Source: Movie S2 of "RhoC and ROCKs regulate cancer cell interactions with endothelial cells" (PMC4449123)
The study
The authors use siRNA to deplete the small GTPase RhoC or the kinases ROCK1 and ROCK2 in PC3 human prostate cancer cells, and test how the cancer cells interact with vascular endothelial cells in culture and in mouse lungs.

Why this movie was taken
It compares PC3 cells given different siRNAs, added to a confluent layer of human umbilical vein endothelial cells (HUVECs, not dye-labelled). Three panels, labelled left to right: Control (control siRNA), ROCK1-1 (siRNA against ROCK1), ROCK2-1 (siRNA against ROCK2). PC3 cells were used 72 h after transfection. Green is CFSE, a dye loaded into the PC3 cells to identify them; it does not report activity. Grey is the transmitted-light (phase) image. Time-lapse at 37 °C, 10× or 20× objective. The caption says one frame every 5 min for 300 min, but the printed clock runs from 0 to 575 min; this mismatch is unexplained. Many file frames are repeats. Scale bar 50 µm.

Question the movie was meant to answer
How do the shape, brightness and position of PC3 cells relative to the endothelial layer change over time, and do the three conditions differ?

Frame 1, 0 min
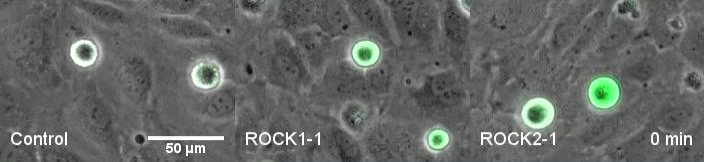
PC3 prostate cancer cells have been placed on a confluent endothelial layer, a culture model of a circulating tumour cell meeting a vessel wall. To settle, a cancer cell must adhere, spread and push between endothelial cells that hold each other through junctions, a step called intercalation. ROCK1 and ROCK2, kinases activated by Rho GTPases including RhoC, promote myosin II contraction and stabilise actin through LIM kinase. In other cells, this tension rounds the body and restrains protrusions, but it also helps move the cell body, so losing either kinase could speed or hinder entry. Because only the PC3 cells received siRNA, differences should originate in the cancer cells, though the endothelium may respond.

At the start, the two clearly CFSE-labelled PC3 cells in each condition are still round, roughly 13–22 µm across, with bright phase edges showing that they stand above the HUVECs. The ROCK1 field also holds a grainy, lower cell with only faint CFSE, so not every PC3 cell there begins as a bright sphere. The HUVECs lie flat, with visible nuclei and nucleoli and no obvious gaps beneath the PC3 cells. The enlarged ROCK2-depleted cell has a smooth outline with no clear protrusion, so spreading has not visibly begun. The weaker CFSE in control cells probably reflects loading or display differences, not ROCK activity. The frame cannot show how completely either kinase was depleted.

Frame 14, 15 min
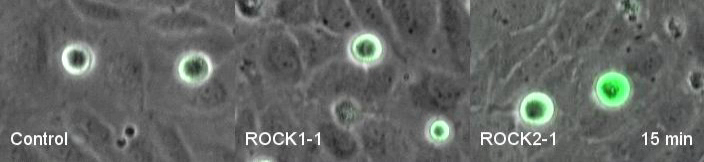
In all three conditions, the PC3 cells are still at an early stage of contact with the endothelium, because every clearly CFSE-labelled cell keeps a round body and bright phase edge, with no clear lamellipodium. The spacing between the two control cells falls by about 4 µm and that between the two ROCK2-depleted cells grows by about 6 µm, mostly by 5 min, with little change afterwards. HUVEC borders in all three fields also shift by roughly 3–6 µm in that first step and far less later. The early PC3 movement therefore cannot be read simply as rolling on weak contacts: a settling stage, a change in the layer or missing time could all contribute. The two round ROCK1-depleted cells change their spacing least, by about 2 µm.

The HUVECs still lie flat around the cancer cells, and no junction visibly opens; their fainter nucleoli and the smoother control cell surface fit a change of focus. Losing either kinase has therefore not caused visible spreading or intercalation within 15 min. Adhesion strength and cortical tension may already differ, but cell outlines cannot reveal that.

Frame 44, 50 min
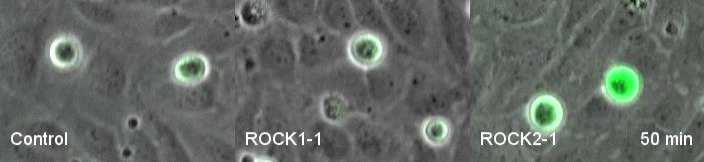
The PC3 cells in all three conditions remain in the adhesion phase, still rounded above the endothelium, but their contacts are not yet firm. One control cell drifts about 9 µm, widening its distance from its neighbour by about 5 µm, and both ROCK2-depleted cells shift about 7 µm, whereas the upper ROCK1-depleted cell ends almost where it began. Weak, renewing contacts could allow this drift, and so could the underlying endothelial cells, which themselves move several micrometres over the same time.

The first shape changes are small. The other control cell becomes slightly oval, probably through uneven cortical tension or attachment. The strongly labelled ROCK2-depleted cell keeps a small phase-bright bump facing its neighbour, already faintly present at 15 min. It could be a bleb, an early protrusion or an endothelial contact, and it does not grow into a lamellipodium. The smaller ROCK1-depleted cell has a weaker phase halo, perhaps from slight flattening or a focus change. No HUVEC junction visibly opens, so there is no clear kinase-dependent difference in intercalation yet.

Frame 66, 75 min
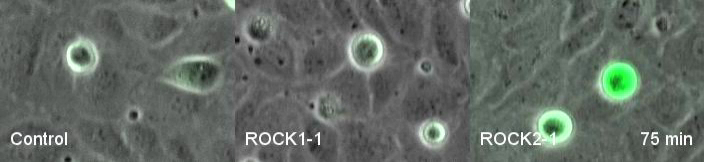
One control PC3 cell now begins to spread and possibly intercalate. It is already a flatter oval at 60 min, and at 65 min it is a teardrop, its narrow end facing its neighbour, with most of its phase halo gone. By 75 min it remains flattened, with a broader far end. Lower height with polarity suggests that firmer adhesions and actin-driven extension have overcome cortical tension. Loss of the halo fits the cell sinking between HUVECs, but this view cannot separate that from flattening on top of them. How fast it switched is unclear: HUVECs in all three fields also jump between 60 and 65 min, by about as much as they usually move in 20 min, so time is probably missing here and no adhesion threshold can be inferred.

The other control cell stays round and is displaced about 8 µm toward it in the same step, at least partly for the same reason. The upper ROCK1-depleted cell stays round and nearly stationary although fine bright lines, probably HUVEC borders, meet beneath it, so lying over a junction is not enough for entry. One ROCK2-depleted cell moves about 10 µm by 65 min and then stops, still round; the other's bump fades, arguing against a lasting protrusion. One responding control cell cannot establish a kinase effect.

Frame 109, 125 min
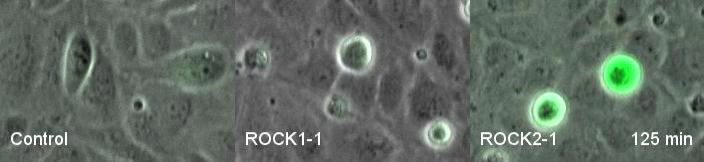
Both early control PC3 cells have now left the round state, and the second one shows how entry may proceed. Between 90 and 105 min it becomes pointed at both ends, reaches about 34 µm in length by 120 min, and at 125 min is a lens about 40 µm long that has lost its ring-like halo. Two opposed tips with bright margins along the sides suggest a cell wedging along an endothelial junction, with neighbouring HUVECs pressing on its flanks, though the junction itself is not labelled. Most of the lengthening is gradual; only the last step coincides with a jump of the HUVECs in all fields, where time is probably missing again. The first control cell broadens by 90 min and then holds its place, now nearly as phase-dark as the HUVECs. Its fainter CFSE fits thinning of the cell rather than dye loss.

The ROCK1- and ROCK2-depleted cells stay round and phase-bright. The smaller ROCK1-depleted cell keeps a strong halo, so its earlier weakening was probably focus. One ROCK2-depleted cell still drifts several micrometres, suggesting weak anchorage. If low tension alone drove spreading, these cells should lead; instead they lag, so ROCK may help strengthen adhesions or pull the body in. Two cells per condition cannot prove it.

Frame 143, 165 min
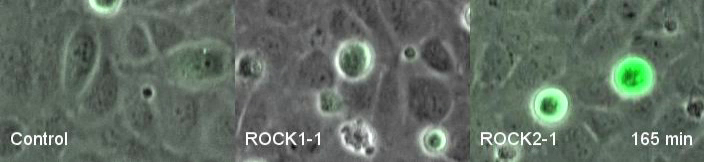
The control PC3 cells move further into the endothelial layer: the lens-shaped cell broadens and its bright flanks dim, as expected if its height falls toward that of the HUVECs. The teardrop cell stays flat and in place. A third control cell, which comes into view at 135-145 min, is still round, so entry is not synchronous even with ROCK intact.

The ROCK1- and ROCK2-depleted PC3 cells remain round and bright-rimmed. The strongly labelled ROCK2-depleted cell slides about 8 µm, while HUVEC features nearby mostly move less and in differing directions, so weak anchorage explains its drift better than transport by the endothelium alone.

In the ROCK1 field, an apparently unlabelled cell, probably the HUVEC whose nucleus lay there at 125 min, breaks up into dark granules and blebs from 130 min, then contracts into a bright, lumpy mass by 150 min, resembling apoptosis. In other cells, caspase-cleaved ROCK1 drives such contraction and blebbing (PMC8087448); HUVECs received no siRNA. Settling debris is possible, and one death cannot be attributed to PC3 knockdown.

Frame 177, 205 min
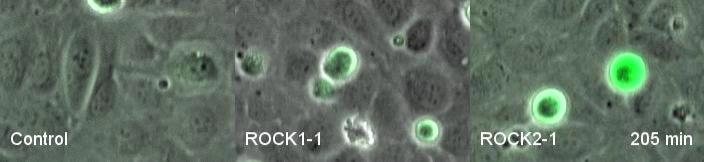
The ROCK1-depleted PC3 cells show their first clear protrusion, but it does not last. The large upper cell is oval by 180 min and at 185 min has a ragged, phase-dark extension toward its weakly labelled neighbour. By 190 min this has collapsed into a blunt taper, and by 205 min the cell is a bright-rimmed oval touching that neighbour, its body having moved several micrometres. The cell can therefore deform and extend, probably by actin-driven ruffling or blebbing, but did not convert this into stable spreading. ROCK2 or residual ROCK1 could power the retraction; a weak grip on the endothelium could explain why the extension failed.

The two spread control cells now take different shapes. The second keeps its lens form, one crisp bright flank and two long tips beside a HUVEC, as expected if it is still confined along a junction. The first draws in its taper and by 185 min is an irregular, dim cell with a broad thin margin, as expected of a flattened cell spreading in several directions. The third control cell stays round.

Both ROCK2-depleted cells remain round, shifting only a few micrometres. The dying cell in the ROCK1 field remains a lumpy remnant, not cleared by its neighbours.

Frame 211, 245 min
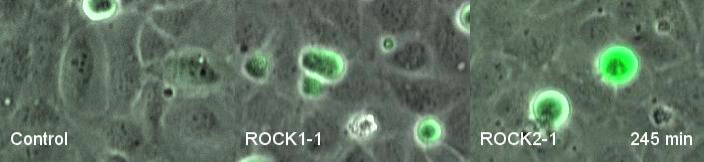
The second control PC3 cell, the one that had wedged between HUVECs, now opens out into the layer, while the kinase-depleted cells deform without settling. It keeps its lens shape and one crisp flank until 235 min, then by 245 min becomes a broad, dim oval with a thin margin, its nucleus and cluster of nucleoli still plain and its CFSE barely above the HUVECs. A thin, wide cell of this kind fits full spreading within or on the endothelium. The first control cell also stays low, its dark body tapered inside a thin margin. The third control cell is still round.

The upper ROCK1-depleted cell turns and lengthens against its weakly labelled neighbour by 215 min, shows a brief ragged edge at 225 min, then becomes bean-shaped but keeps its bright border. Its cortex can therefore remodel, but contact with the neighbouring PC3 cell may compete with spreading on the endothelium.

Both ROCK2-depleted cells remain tall and round. A dark body lies against the lower one from about 220 min and by 245 min overlaps its edge as a ragged patch, which could be debris as well as a ruffle or bleb.

HUVEC borders and nuclei in all three fields jump between 240 and 245 min, as they did at the earlier hour marks, so time is probably missing and speeds here are unreliable.

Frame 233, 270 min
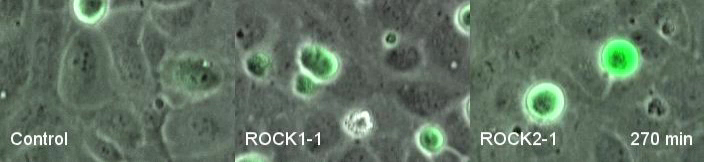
The ROCK1-depleted PC3 cell repeats a cycle of extension and collapse, so its difficulty seems to lie in holding a protrusion rather than making one. By 255 min a ragged, phase-dark extension leaves its end farther from its small neighbour. The cell stays elongated at 260 min, then shortens into a bright-rimmed, blunt body by 265-270 min. Weak or short-lived adhesions could let the cortex pull the extension back, probably using ROCK2 or residual ROCK1.

Both ROCK2-depleted cells remain tall and round. The ragged patch on the lower one is gone by 255 min, so it was not the start of spreading. A thin process beneath the strongly labelled cell lengthens to about half a cell diameter and swings sideways. It may be a filopodium or tether, but an endothelial edge could look similar.

The second control cell, now a thin oval, widens at one end, so it continues to spread after entering the layer. The first control cell loses its taper and broadens, so its polarity was temporary. The third control cell stays round beside the second.

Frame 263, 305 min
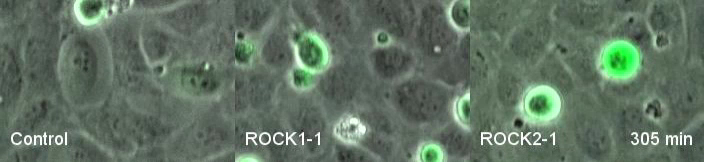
The ROCK1-depleted PC3 cell completes another rounding phase and starts a new protrusion, which supports the idea that it can protrude but not hold its spread shape. Its blunt body becomes nearly circular by 285-300 min, as cortical tension would produce. By 305 min it is oval, with a ragged, phase-dark ruffle or bleb at the end away from its small neighbour. That placement suggests the contact biases where the cortex protrudes, but the body keeps its bright border, so the cell has not flattened.

Both spread control cells stay low. The first loses more of its bright margin and narrows to a dim ellipse by 305 min, while the second remains a broad, thin oval, so control cells keep remodelling without returning to the round state. The third control cell remains round; lumpy bright material appears beside it at 305 min and could be blebs or a dying neighbour.

Both ROCK2-depleted cells stay round. The process beneath the strongly labelled one shortens by 280-285 min and is nearly gone by 305 min, so it was not lasting anchorage. HUVECs in all three fields shift abruptly between 300 and 305 min, so time is probably missing again.

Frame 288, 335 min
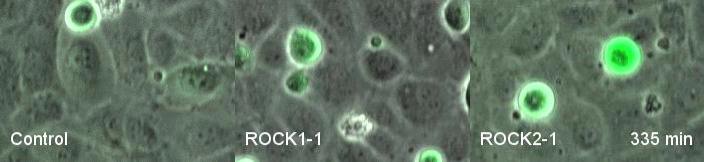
The ROCK1-depleted PC3 cell completes another cycle of protrusion and collapse, strengthening the case that it fails to stabilise extensions. The ragged tip becomes a rounded, phase-dark lobe by 315 min, which looks more like a bleb, where membrane bulges from the cortex under pressure, than a flat lamellipodium. It is drawn back from 325 min, leaving a nearly round, bright-rimmed cell with only a small point by 335 min. The cell's overlap with its small neighbour shrinks to a narrow contact as their bodies separate by several micrometres, so adhesion between the two is also loose.

Another CFSE-labelled ROCK1-depleted cell, only partly inside the field, is round with a double bright rim until about 325 min, then is reduced to a thin crescent by 335 min. It may be leaving the field, or flattening; the visible part cannot decide.

The first control cell holds its place and broadens again, with a thin, uneven margin, and the second stays a thin oval, so both still remodel while remaining low. The third control cell stays round; the granular, unlabelled mass beside it persists, which favours a dying neighbour over short-lived blebs.

Both ROCK2-depleted cells remain round, the lower one creeping about 3 µm, still without visible spreading.

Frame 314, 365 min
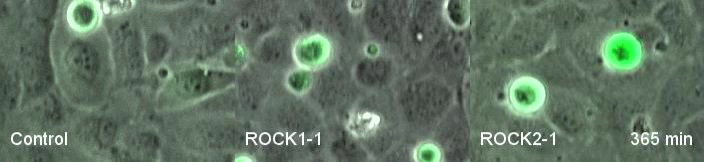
The first control PC3 cell polarises again while staying low in the endothelial layer. From 345 min it lengthens out of its oval, and by 365 min it has a broad end and a long taper with bright, converging edges. Its interior stays nearly as phase-dark as the HUVECs, so the taper probably reflects cell extension or squeezing between endothelial neighbours rather than a return to rounding. Its earlier taper also disappeared, so lasting directed migration is not established. The second control cell stays a thin oval, with the third still round at its end.

The upper ROCK1-depleted cell loses its small point and is almost circular from 345 to 360 min, then becomes slightly uneven at 365 min while still touching its neighbour. This is another rounded phase, without clear spreading. At the field's edge, the crescent left by another labelled cell gives way at 365 min to a faint, low border. That could be an early flattening of a ROCK1-depleted cell, or a HUVEC taking its place in view. The dying cell's remnant becomes more compact but is not cleared.

Both ROCK2-depleted cells stay tall and round. The lower one shifts about 7 µm, but a nearby HUVEC moves in a similar direction, so here transport by the endothelium could contribute alongside weak anchorage.

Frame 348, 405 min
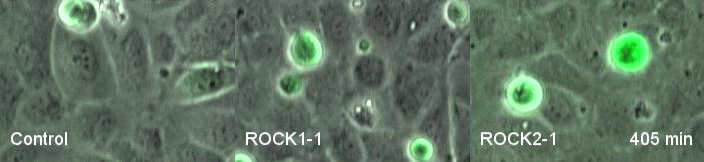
The third control PC3 cell now leaves the round state, more than five hours after the first control cell. It stays circular until 400 min, then at 405 min is wider and holds two unequal lobes within one bright rim, CFSE being stronger in one. This could be the start of spreading, a cell dividing, or an uneven contraction; it has not yet flattened. The broad, thin cell on whose end it sits is the second control PC3 cell, which turns from oval to more angular, so an already spread cancer cell may be part of its support. The first control cell shortens its taper into a low ellipse.

The upper ROCK1-depleted cell goes through another cycle: it rounds at 370-375 min, pushes out a ragged extension away from its small neighbour by 390 min, then pulls back into a bright-rimmed oval by 405 min. Protrusion therefore still fails to become spreading.

The dying cell abruptly loses its phase brightness by 395 min, leaving dark granules and two bright specks inside a thin outline. This fits membrane rupture after apoptosis (secondary necrosis), though engulfment by a neighbouring HUVEC is possible.

Both ROCK2-depleted cells stay round; the strongly labelled one drifts about 4 µm.

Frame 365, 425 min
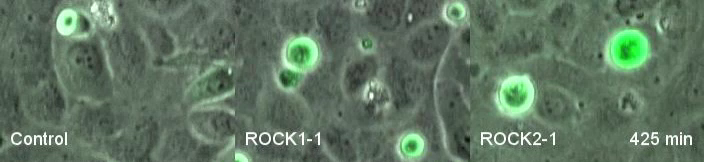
The third control PC3 cell separates into unequal parts instead of spreading as a whole. At 410-420 min its CFSE lies in a compact bright ball set within the larger old outline, and by 425 min the ball, a little over half the earlier width, sits beside a low, dark body without clear CFSE. Division with one flat daughter could look like this; so could cortical contraction after failed attachment, shrinkage in early death, or a HUVEC exposed beneath it. Entry is therefore not assured with ROCK intact.

The first control cell stays low but tilts and shifts between 420 and 425 min. HUVEC borders in all fields jump in the same step, so time is probably missing and endothelial movement may have carried it. The second control cell stays broad and thin.

The upper ROCK1-depleted cell rounds up again from 410 min, and its small neighbour is tucked closer by 425 min. The dead cell's remnant moves several micrometres toward an adjoining HUVEC whose outline becomes irregular; engulfment is possible but not shown.

Both ROCK2-depleted cells stay tall and round. The lower one creeps about 5 µm and shows only a small edge bump.

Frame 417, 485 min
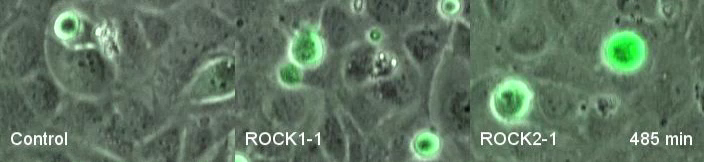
The lower ROCK2-depleted PC3 cell begins to leave its tall, round state. Until 480 min it is compact and bright, but at 485 min it is wider, with a dark, mottled interior, an uneven rim and weaker CFSE per area, as expected if the body starts to lower and thin. Its strongly labelled companion stays round. The HUVECs in all fields jump in the 480-485 min step, so the change may have taken longer than 5 min.

The upper ROCK1-depleted cell begins another protrusion after its longest quiet phase. It stays nearly circular, with a strong phase rim, from 425 to 480 min, then by 485 min is oval with a ragged CFSE-positive edge, again facing away from its small neighbour. The repeated placement fits a contact that biases where the cortex ruffles or blebs, but the tall body shows no stable spreading.

The dead cell's remnant shrinks to dark granules and bright specks, which by 485 min lie against the adjoining HUVEC's nucleus, apparently within its outline. This strengthens the case for engulfment, though debris lying on top could look similar.

The first control cell stays low but broadens, its flanks brightening around 455 min as the HUVEC beside it contracts and changes shape, so endothelial pressure may be shaping it. The third control cell's CFSE-bearing part remains compact.

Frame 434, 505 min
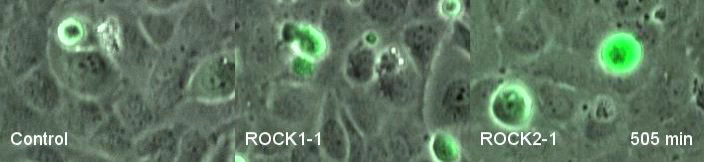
A second ROCK1-depleted PC3 cell, previously round, now moves and changes shape, so the protrusive behaviour is not unique to the pair. It travels about 11 µm from 485 to 500 min beside a large flat cell, then between 500 and 505 min turns from a bright round body into a dark, angled oval with a lopsided rim. No jump of the HUVECs accompanies that step, so this switch is genuinely quick. The large cell's nucleus shifts the opposite way, so simple transport is unlikely. Uneven adhesion or early spreading could explain the shape, but one frame cannot show that it will last. The large flat cell may be a HUVEC; its few big nucleoli resemble those of spread PC3 cells, yet its CFSE does not exceed that of the HUVECs.

The upper ROCK1-depleted cell withdraws its ragged edge at 490 min, extends again from 495 min, and by 505 min has a bent body with a phase-dark lobe away from its small neighbour. This faster renewal suggests a bleb or ruffle forming where the cortex is locally weak, still without flattening.

The lower ROCK2-depleted cell continues its change: its interior stays dark, it is broader than at 480 min, and its CFSE keeps fading, as a slowly lowering cell would show. Its companion stays round. The first control cell broadens as its bright flanks dim; the compact one does not re-spread.

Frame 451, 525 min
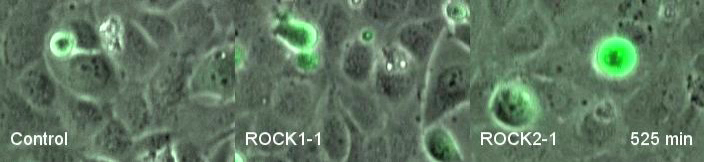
One cell in each knockdown field is now clearly lowering. The second ROCK1-depleted PC3 cell's angled oval persists and lengthens along the border of the large flat cell, while its interior darkens and its bright rim thins by 525 min. It may be flattening or starting to wedge in, so in this cell ROCK1 depletion does not prevent the step, though knockdown may be incomplete. The lower ROCK2-depleted cell, already dark inside, develops small edge bumps from 510 min and loses much of its rim by 525 min, as its CFSE keeps fading; the other stays round.

The upper ROCK1-depleted cell turns its dark lobe into forked, finger-like projections by 515 min, then partly withdraws them. Such thin fingers fit actin-supported protrusions or retraction fibres, so blebbing alone is too simple.

The compact part of the third control cell slides about half its diameter along the edge of the second control cell, whose nucleus hardly moves. The bright strand beside it runs between that spread PC3 cell and the low dark body, so it is probably their shared border.

An unlabelled cell in the control field breaks into dark blebs and granules from 520 min, resembling the earlier death in the ROCK1 field. Endothelial death is therefore not peculiar to one condition.

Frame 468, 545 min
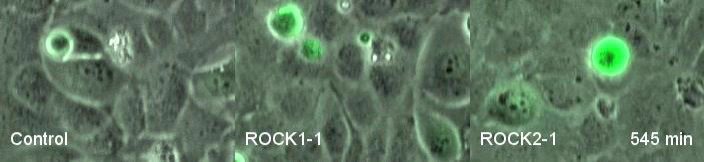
The lower ROCK2-depleted PC3 cell now completes its flattening, the first clear case in that field and about eight hours after the first control cell. Its bright rim thins through 530-535 min and is nearly gone by 540 min, leaving a broad, irregular, dim cell with visible nucleoli at 545 min. Its CFSE per area has roughly halved since 480 min, which fits a thinner cell. Adhesion has probably overcome cortical tension gradually, over about an hour of recorded time, so ROCK2 depletion does not abolish spreading, but this view cannot show whether the cell has entered the layer. Its strongly labelled neighbour stays tall and round.

The second ROCK1-depleted cell continues to flatten: by 545 min it is a low teardrop with bright edges beside the large flat cell. The upper ROCK1-depleted cell draws in its projections by 540 min and rounds again, its small neighbour reduced to a narrow contact by 545 min, so their adhesion is loose.

The first control cell regains bright flanks but stays low; the compact one remains round, while the dark body beside it widens. Cells in all three fields jump between 540 and 545 min, so time is probably missing in that step.

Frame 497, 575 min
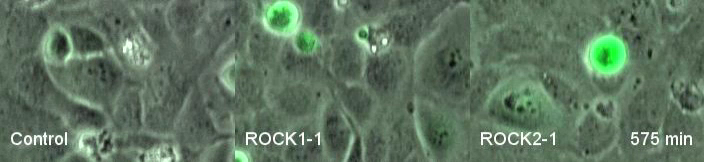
The ROCK1- and ROCK2-depleted PC3 cells that spread late now consolidate that state, so neither knockdown blocks spreading in every cell. The ROCK2-depleted cell widens from 555 min into a roughly triangular shape with a thin margin and visible nucleoli, as expected if adhesion and actin-driven extension flatten it. The second ROCK1-depleted cell keeps bright flanks until about 565 min, then loses them by 575 min as it becomes nearly as low as the HUVECs. This fits entry into the layer, though flattening on top remains possible. Their fully visible CFSE-labelled companions stay round, the upper ROCK1-depleted cell again lying close to its small neighbour, so responses vary within each knockdown.

The compact control cell also begins to lower: from 550 min it widens into an oval ring and its CFSE-bright rim thins, while the dark body beside it is broad and flat. The second control cell stays thin beneath them. The first control cell narrows and passes almost out of view; endothelial movement could contribute. A second granular mass enters the control field by 570 min, so unlabelled cells are dying there too. Two control cells settled hours before the clearest knockdown cases, but so few cells cannot establish the kinase effect.

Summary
A cancer cell settling into a vessel lining must adhere, flatten and push between endothelial cells. Actin extends it, while ROCK-driven myosin tension, known from other cells, can round it, strengthen adhesions and move its body. The clearly labelled PC3 cells first seen here began round and tall on the HUVECs. One control cell was a flatter oval at 60 min and a low teardrop at 65 min. A second wedged into a lens between 90 and 125 min, then opened by 245 min into a broad, thin cell that stayed spread to the end. A third stayed round until 400 min, separated into a compact labelled part and a low dark body by 425 min, and began to lower only from 550 min. The large ROCK1-depleted cell extended and collapsed repeatedly from 175 min and was round again at 575 min. Another ROCK1-depleted cell flattened from 505 min and was low by 575 min. One ROCK2-depleted cell lowered gradually from 485 min and was flat by 545 min; its strongly labelled companion stayed round throughout. Meanwhile, HUVECs shifted and changed shape, and unlabelled cells, probably HUVECs, died in both the ROCK1 and control fields.

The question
The movie answers partly. In every condition, some PC3 cells change from round and phase-bright to low and irregular, and their CFSE weakens as they thin. The timing differs: two control cells already lie low at 165 min, while the clearest flattening in the knockdown fields comes after 480 min, seen by comparing 475 with 575 min. At 305 min the main ROCK1- and ROCK2-depleted cells are still bright-rimmed. This fits delayed spreading, not a complete block. However, few cells are followed, one control cell also lags, and the control field is the same one shown in the companion RhoC movie, so it is not an extra replicate. One labelled ROCK1-depleted cell at the field's edge may have flattened at 335-365 min. Knockdown is not shown, and phase contrast cannot separate intercalation from flattening on top. HUVECs in all fields jump after every clock hour by roughly 20 min of ordinary movement, so the clock probably omits time.

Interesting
First, the large ROCK1-depleted cell repeatedly extends, mostly away from its small neighbour, and collapses (for example 305 and 485 min). In keratinocytes, ROCK1 loss stops immature adhesions from maturing, whereas ROCK2 loss makes large, stable ones (PMC3278444). ROCK1 may likewise help PC3 cells keep new adhesions, with the contact setting polarity. The cycling is clear; the cause is uncertain, since this is one cell. Imaging paxillin and F-actin in isolated and paired cells, with siRNA-resistant ROCK1 rescue, would test it.

Second, flattening may run at different speeds. The second ROCK1-depleted cell switches from round to a dark oval within 500-505 min, away from any hour mark, whereas the ROCK2-depleted cell takes about an hour from 485 min. The control change at 60-65 min cannot be timed, because it spans a jump. An adhesion threshold or a junction opening could explain the quick case; I am moderately confident of the contrast, not of the mechanism. Confocal imaging of VE-cadherin and PC3 membranes, with integrin blocking and continuous timing, could separate these.

Third, the dying cell's remnant ends up against a neighbouring HUVEC's nucleus by 485 min, so the endothelium may engulf dead cells and keep the layer closed; endothelial cells are known to take up apoptotic debris (PMC4859537). Confidence is low to moderate, because debris could lie on top. Annexin V, a pH-sensitive dye and z-stacks would test uptake.

